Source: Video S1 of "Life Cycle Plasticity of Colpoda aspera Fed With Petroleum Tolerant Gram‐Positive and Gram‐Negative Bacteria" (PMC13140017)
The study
The authors isolated C. aspera and six bacterial strains (three gram-positive, three gram-negative) from soil contaminated with light crude oil. They gave bacteria-cleaned cysts one strain at a time in 0.5% LNA medium at 24°C, and recorded excystation time, generation time and cyst production.

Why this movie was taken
It documents the reproductive cysts in the life cycle of C. aspera. The cells are live; no stain or fluorescent marker is mentioned. The paper describes phase contrast microscopy (Nikon Eclipse 80i), with cysts viewed at 40×. There is one panel. A scale numbered 0 to 100 lies across the field; the value of its divisions is not given. The framing differs between the first and last frames, so cell positions should be compared with each other or with the scale. The bacterial strain supplied, the frame interval and the real duration are not stated, and no clock is printed. A second supplementary video also shows reproductive cysts; this file was matched by its listed caption.

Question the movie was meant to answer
What do the reproductive cysts look like inside, and does their content change during the recording?

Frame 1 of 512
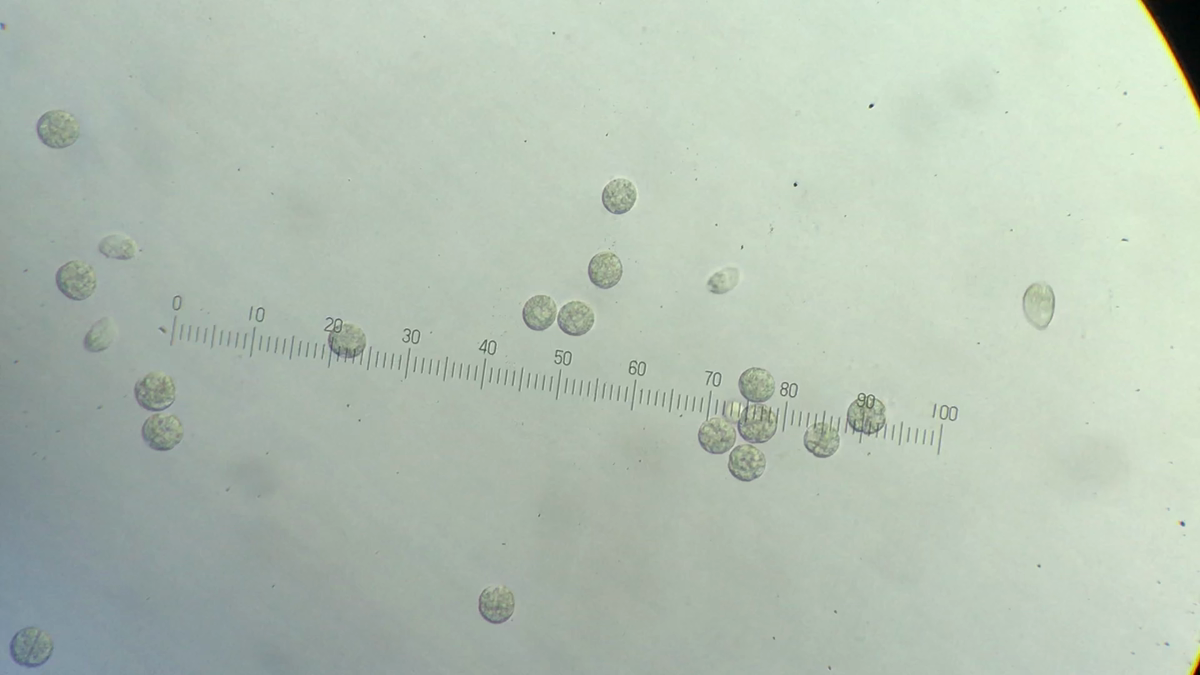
Colpoda aspera is a soil ciliate that alternates between swimming, bacteria-eating cells and encysted stages. In Colpoda generally, a well-fed cell stops swimming, rounds up, secretes a thin wall and divides inside it, usually into two to eight daughters, most often four, which then escape to feed. This reproductive cyst differs from the resting cyst, a thick-walled, undivided survival form made when food or water runs out. The study asks how different soil bacteria, as food, affect excystation, generation time and cyst production; this movie asks what lies inside the reproductive cysts and whether it changes.

Most of the ciliates here have already rounded up: seventeen spherical cells of similar size, each roughly five scale divisions across, lie singly or in small groups. Their cytoplasm is densely granular, probably with food vacuoles and reserves. A line crosses the cyst at the lower left corner, and fainter ones cross a few others, suggesting boundaries between daughters. The touching pair beyond the 40–50 marks is mottled without a clear partition, so each may be undivided or have daughters overlapping in depth. Four paler ovoid cells are probably free swimmers. The largest is longer than a cyst is wide, so it is probably a grown feeding cell; the other three are about a cyst width long and could be recently released daughters, but one frame cannot show their origin or whether they move.

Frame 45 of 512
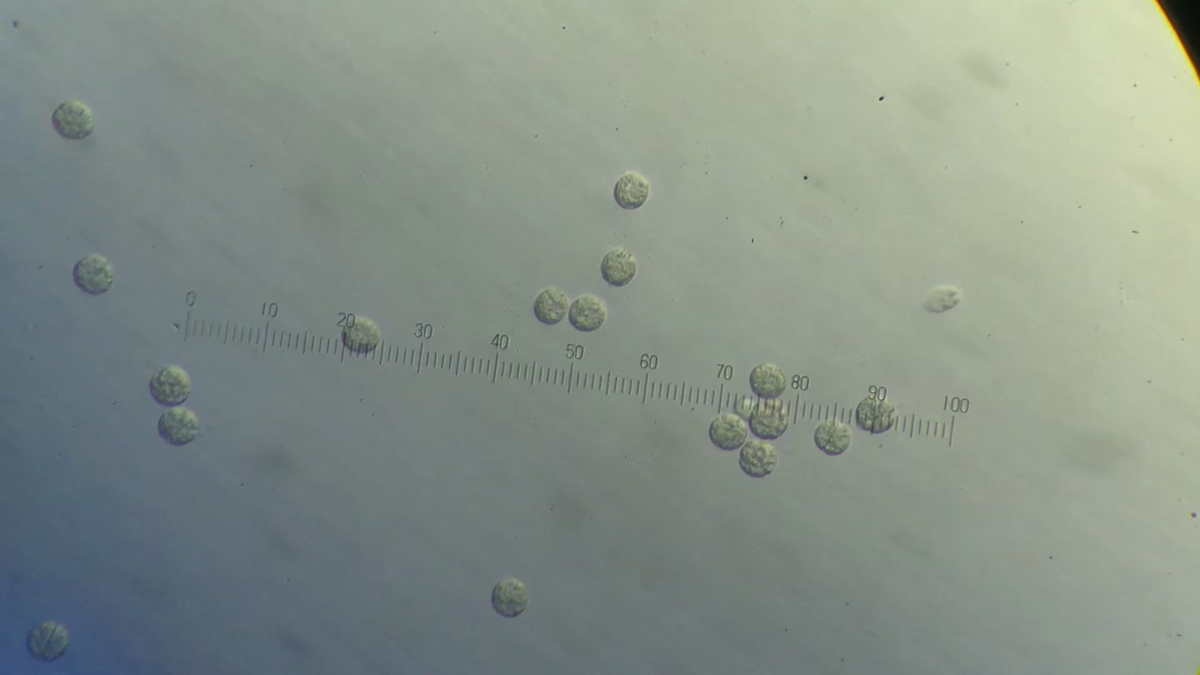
The pale ovoid cells are active swimmers, and some encysted cells move too, inside closed cysts. In the inner of the two cysts beyond the 50–60 marks the granules turn in place by roughly 80°, while those in one member of the touching pair, the one nearer the scale's 0 end, begin turning the opposite way. Its touching partner and most other cysts do not turn, so drift or lighting cannot explain this; the enclosed cells probably rotate by beating their cilia. In the related C. steinii, reproductive cysts raise cilium-assembly and motility genes relative to feeding cells (PMC11237667).

The largest swimmer passes the end of the scale and leaves the field, and two others also leave. One of these slips past the outer cyst beyond the 0 end, which shifts by about a sixth of its width and stays displaced. The last swimmer curves back toward the scale with its paler end leading and its darker, notched end trailing. The mouth of Colpoda lies in the front half (PMC13209594), so this notch is probably not the mouth.

No cyst opens, so no swimmer was released here. The lower-left cyst keeps its single dividing line. Boundaries in several cysts look sharper, but the lighting became more oblique, so this does not show new division.

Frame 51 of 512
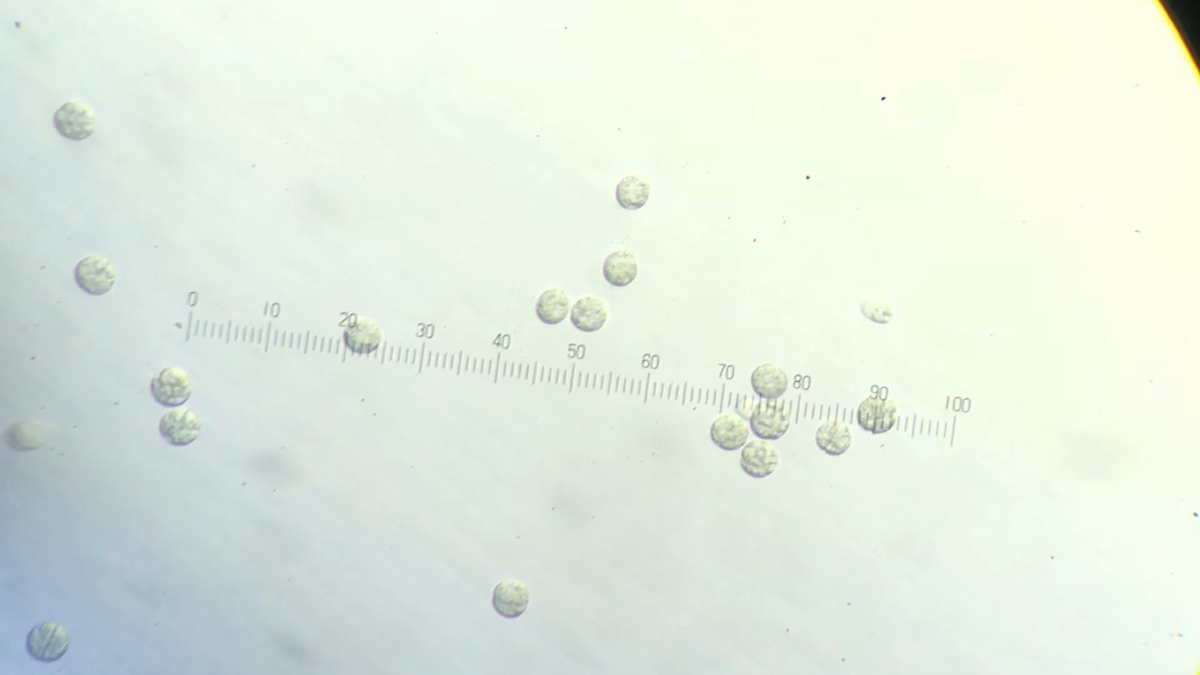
The remaining Colpoda swimmer slows and changes heading while the cysts stay settled. It first swims steadily toward the level of the scale's 90 mark, covering nearly two cyst widths overall, then almost stalls over the last two frames. As it slows, its body swings to the opposite tilt and its outline becomes shorter and more notched, so it is turning and probably rolling as well. Its cilia probably changed their beat to reorient it, though they are not resolved. The bright spots inside may be food vacuoles.

Another pale, blurred cell enters at the left edge, level with the stacked pair. It is probably a swimmer above or below the cysts' focal plane, and it came from outside the field, not from a visible cyst.

No cyst opens or gains a clear new partition. The cyst between the 80 and 90 marks has lines meeting near its centre in both frames, consistent with four daughters already formed. The illumination dims and then brightens, so altered contrast inside cysts is not evidence of division.

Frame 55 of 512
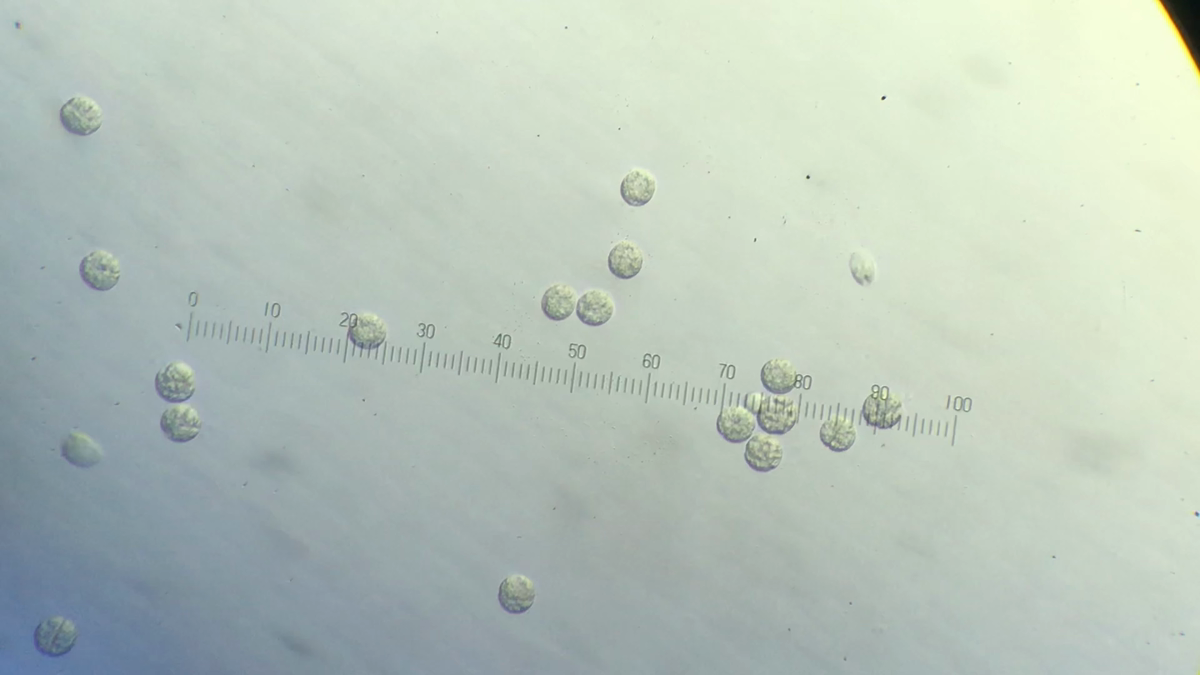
The Colpoda swimmer near the 90 mark turns back, moving away from the scale by slightly more than one cyst width while its long axis swings from lying along the scale to nearly across it. Its notched, darker end trails now as it did during the approach, so the cell has swung round and keeps swimming with its paler end in front. It has not simply backed up along its path, as a ciliate does in an avoiding reaction when its ciliary beat reverses; it more probably steered by beating its cilia unevenly. The beat itself is not resolved.

The cell that entered near the stacked pair swims inward about one and a half cyst widths and gains a sharper oval outline, so it has probably come closer to the focal plane. It is about as long as a cyst is wide, so it could be a feeding cell.

The cysts shift slightly and almost together against the scale, which fits sample drift rather than motility. None opens, and the single-line and four-part cysts keep their partitions; the dimming light accounts for their stronger texture.

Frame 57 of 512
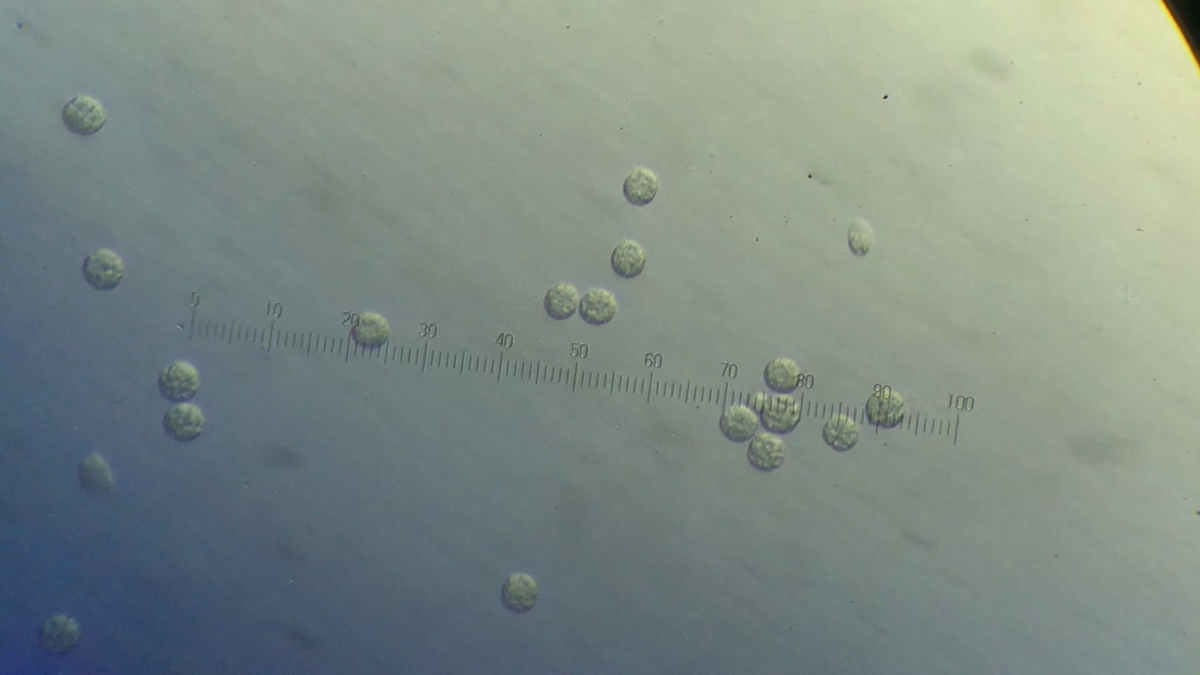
Both Colpoda swimmers keep moving while every cyst stays settled. The one near the 90 mark continues away from the scale at an even pace, about three quarters of a cyst width in all, with its darker, notched end still trailing. Its body swings only slightly, to lie more nearly along its path. Steady travel with the same end in front as before the turn fits ordinary forward swimming, although the cilia are unresolved and the frame interval is unknown.

The swimmer near the stacked pair turns away from it and heads toward the lower-left cyst, moving roughly twice as far in the second step as in the first. Its long axis swings and one end looks more pointed, as expected when a flattened cell turns and rolls.

All seventeen cysts remain closed. The four-part cyst keeps its meeting lines; the lower-left cyst's partition looks fainter only as that corner darkens, so the daughters need not have changed.

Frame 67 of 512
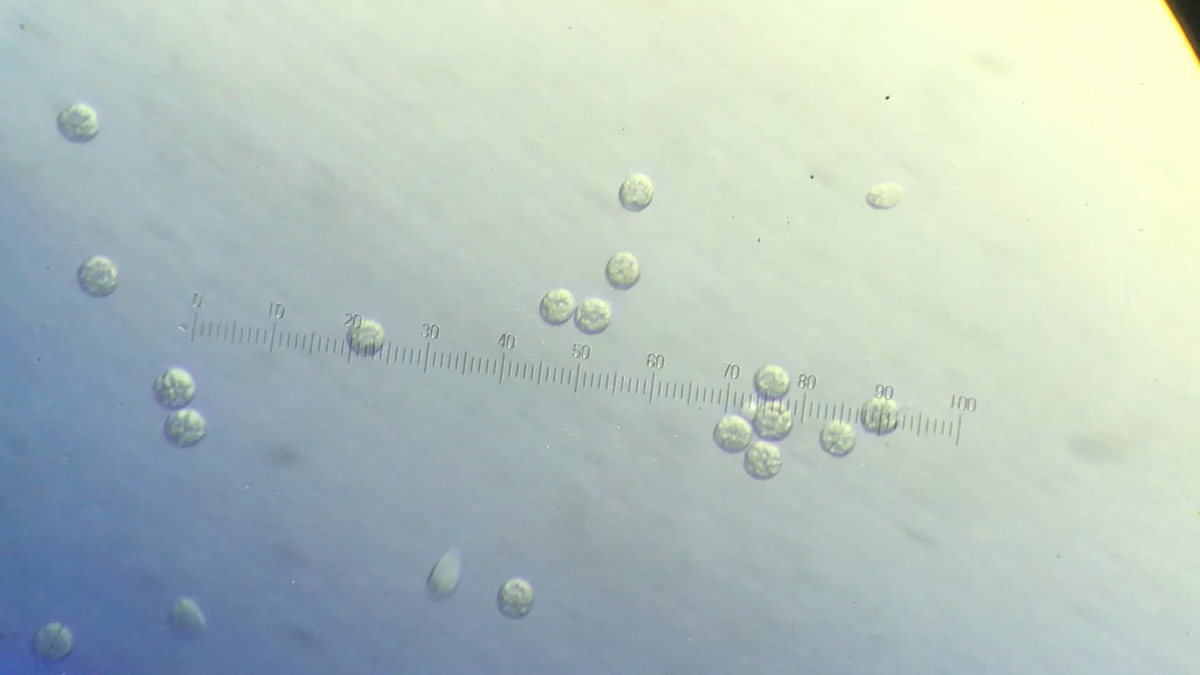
Three Colpoda swimmers now share the field, each behaving differently, while all seventeen cysts stay closed. The one near the 90 mark first keeps moving away from the scale, then veers toward the scale's 100 end and nearly stalls over the last two frames. Its long axis turns with the path until it lies almost along the scale, the darker end still trailing. A body that follows a curve this way favours forward swimming over backing up, though its cilia remain unresolved.

The swimmer from near the stacked pair does not stop at the lower-left cyst: it passes well clear on a nearly straight, even course, covering over four cyst widths. Another, pear-shaped and longer than a cyst is wide, enters from the lower edge and swims toward the scale, narrower end leading. It is probably a grown feeding cell, and it came from outside the field, so no visible cyst released it.

The cysts again drift together only slightly. Brightening light alters their texture, but no new partition is clear.

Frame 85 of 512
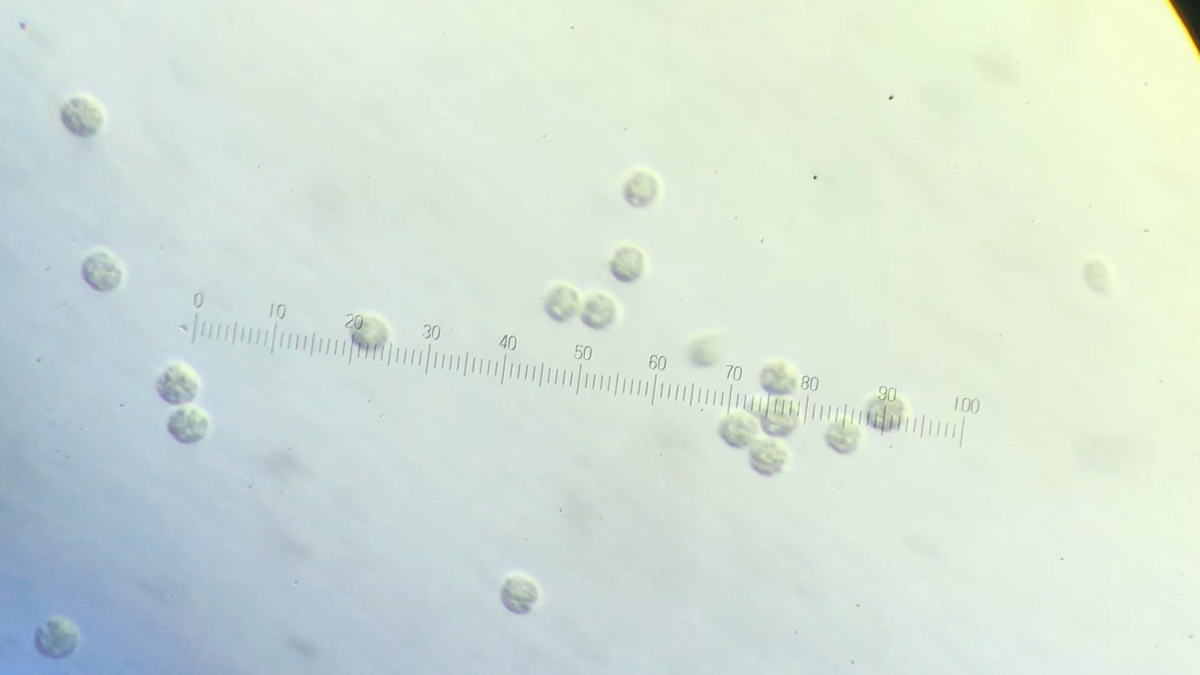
The three Colpoda swimmers keep exploring the open water while all seventeen cysts stay closed, so feeding cells and cysts remain separate populations here. The swimmer near the 90 mark ends its near-stall and travels more than six cyst widths past the 100 end, bending gradually toward the scale's level. Its body lies roughly along this path, supporting forward swimming, until it slows and swings more crosswise, probably starting another turn.

The pear-shaped cell swims faster, at a nearly even pace for about ten cyst widths, and reaches the free space beside the cluster between the 70 and 80 marks. Its outline changes from pointed to rounder, probably as a flattened body rolls and changes depth. It has not visibly touched a cyst. The third swimmer leaves through the lower edge.

Cyst partitions look softer mainly because focus shifts as the light brightens; daughters need not have fused or rearranged, and no release is visible.

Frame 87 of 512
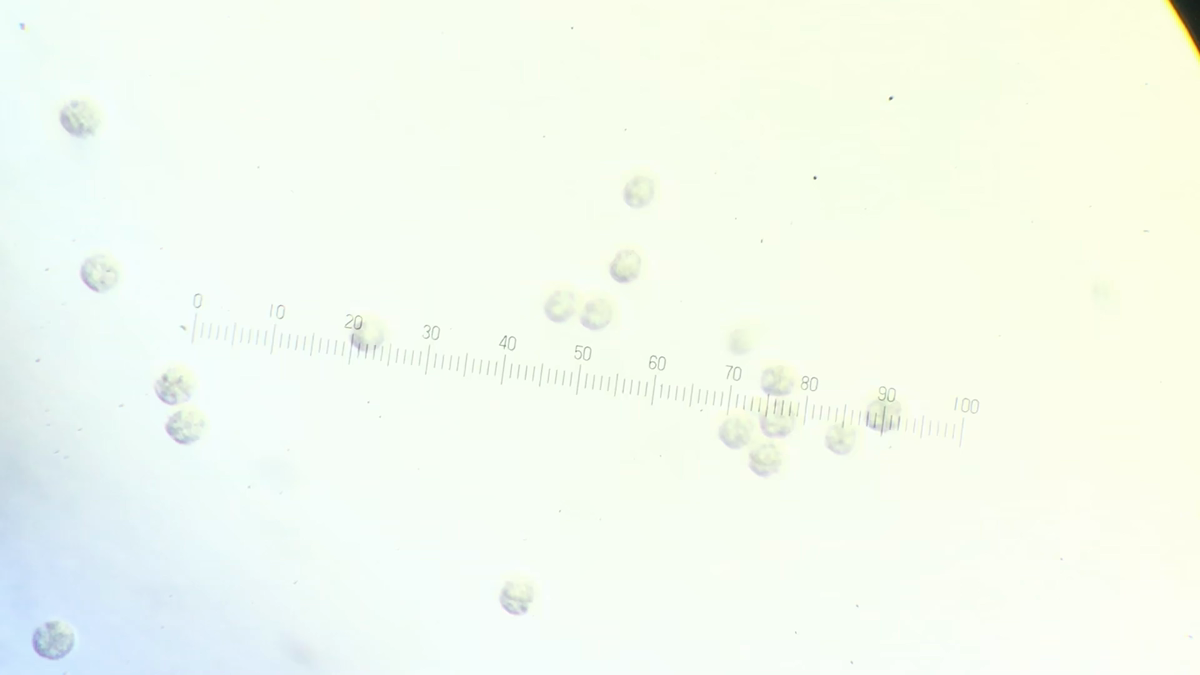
The two remaining Colpoda swimmers slow down while all seventeen cysts stay closed and in place. The formerly pear-shaped cell advances about one cyst width toward the upper cyst of the 70–80 cluster, and its second step is only about half its first. It still stops short of touching that cyst, and its outline becomes more compact, probably because its flattened body is rolling or turning, although glare also hides its edge. The swimmer beyond the 100 end drifts about a third of a cyst width toward the scale's level, then less, which fits the turn suspected earlier. Both cells may be easing their ciliary beat before reorienting, but neither shows a clear reversal.

The upper cyst of the stacked pair shows paler lines between its granular patches, hinting at daughters not evident at the start. These lines vary as the light brightens sharply, so they may be existing boundaries made visible rather than new division.

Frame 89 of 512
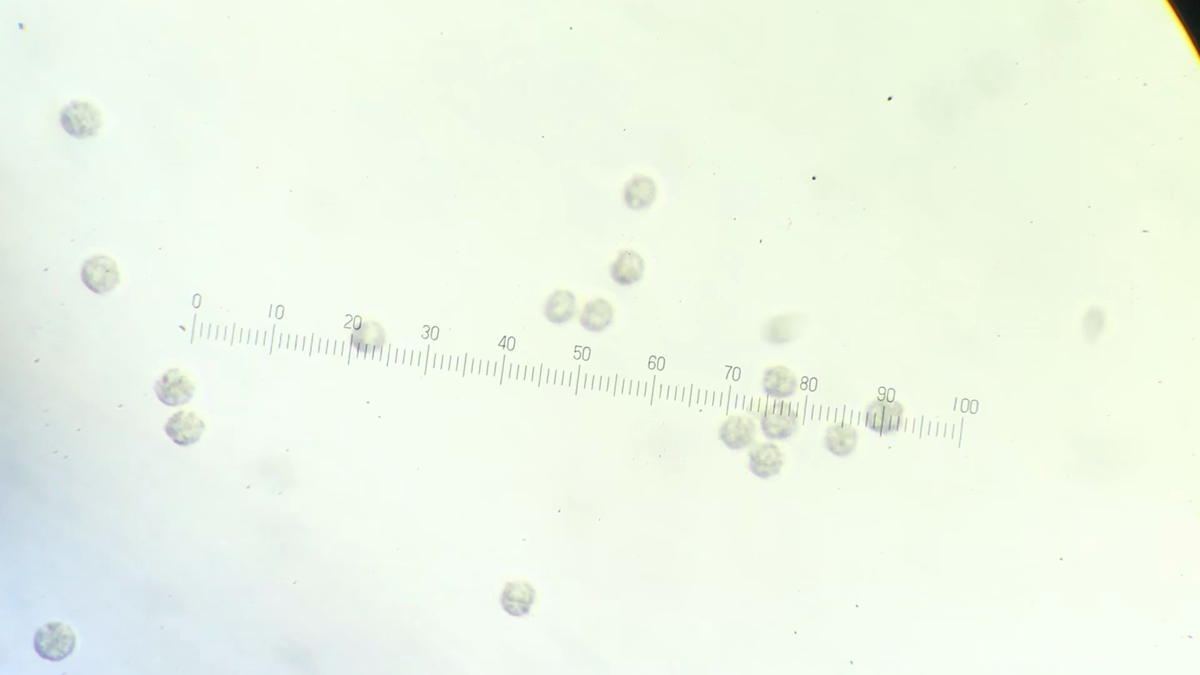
Both Colpoda swimmers come out of their slowdown on new courses, which supports the earlier idea that they were reorienting, while all seventeen cysts stay closed. The swimmer near the 70–80 cluster veers off and passes its upper cyst with a narrow gap of open water. It covers about half a cyst width in each step, roughly parallel to the scale, and its body lengthens along this path. It turned without visible contact, so a collision-triggered avoiding reaction is unlikely; it probably steered by adjusting its ciliary beat, which is not resolved.

The swimmer beyond the 100 end picks up speed toward the scale's level, moving about three quarters of a cyst width in all, with its long axis close to its path.

The upper cyst of the stacked pair keeps the same dark granules and patchy interior. Its pale lines are no clearer as the glare eases, so its division into daughters remains unconfirmed.

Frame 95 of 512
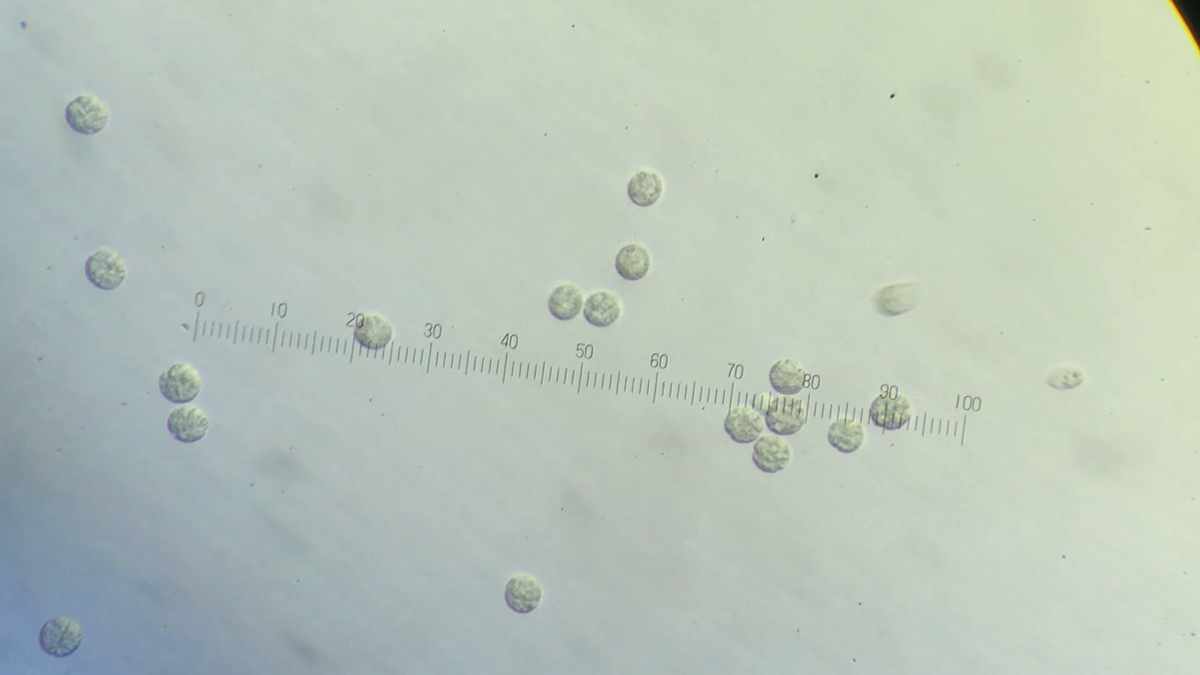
The two Colpoda swimmers now diverge in behaviour. The larger one leaves the 70–80 cluster and cruises about three cyst widths past the 90 mark at a fairly even pace, roughly parallel to the scale, with its body lying along its path and no further pause. The other slows step by step as it curves toward the scale's 100 end, then almost stalls, while its long axis swings by roughly a quarter turn until it lies nearly along the scale. This is another slow-and-reorient episode without contact, so turning in open water looks like part of its normal swimming, probably through uneven or weakened ciliary beat, though the cilia are unresolved.

As it slows, several small rounded bodies become visible inside it, probably food vacuoles; sharper contrast alone could reveal them, so they need not be newly formed.

All seventeen cysts stay closed and shift only slightly together. Their granules and partitions look crisper under the dimmer, oblique light, which is not evidence of new division.

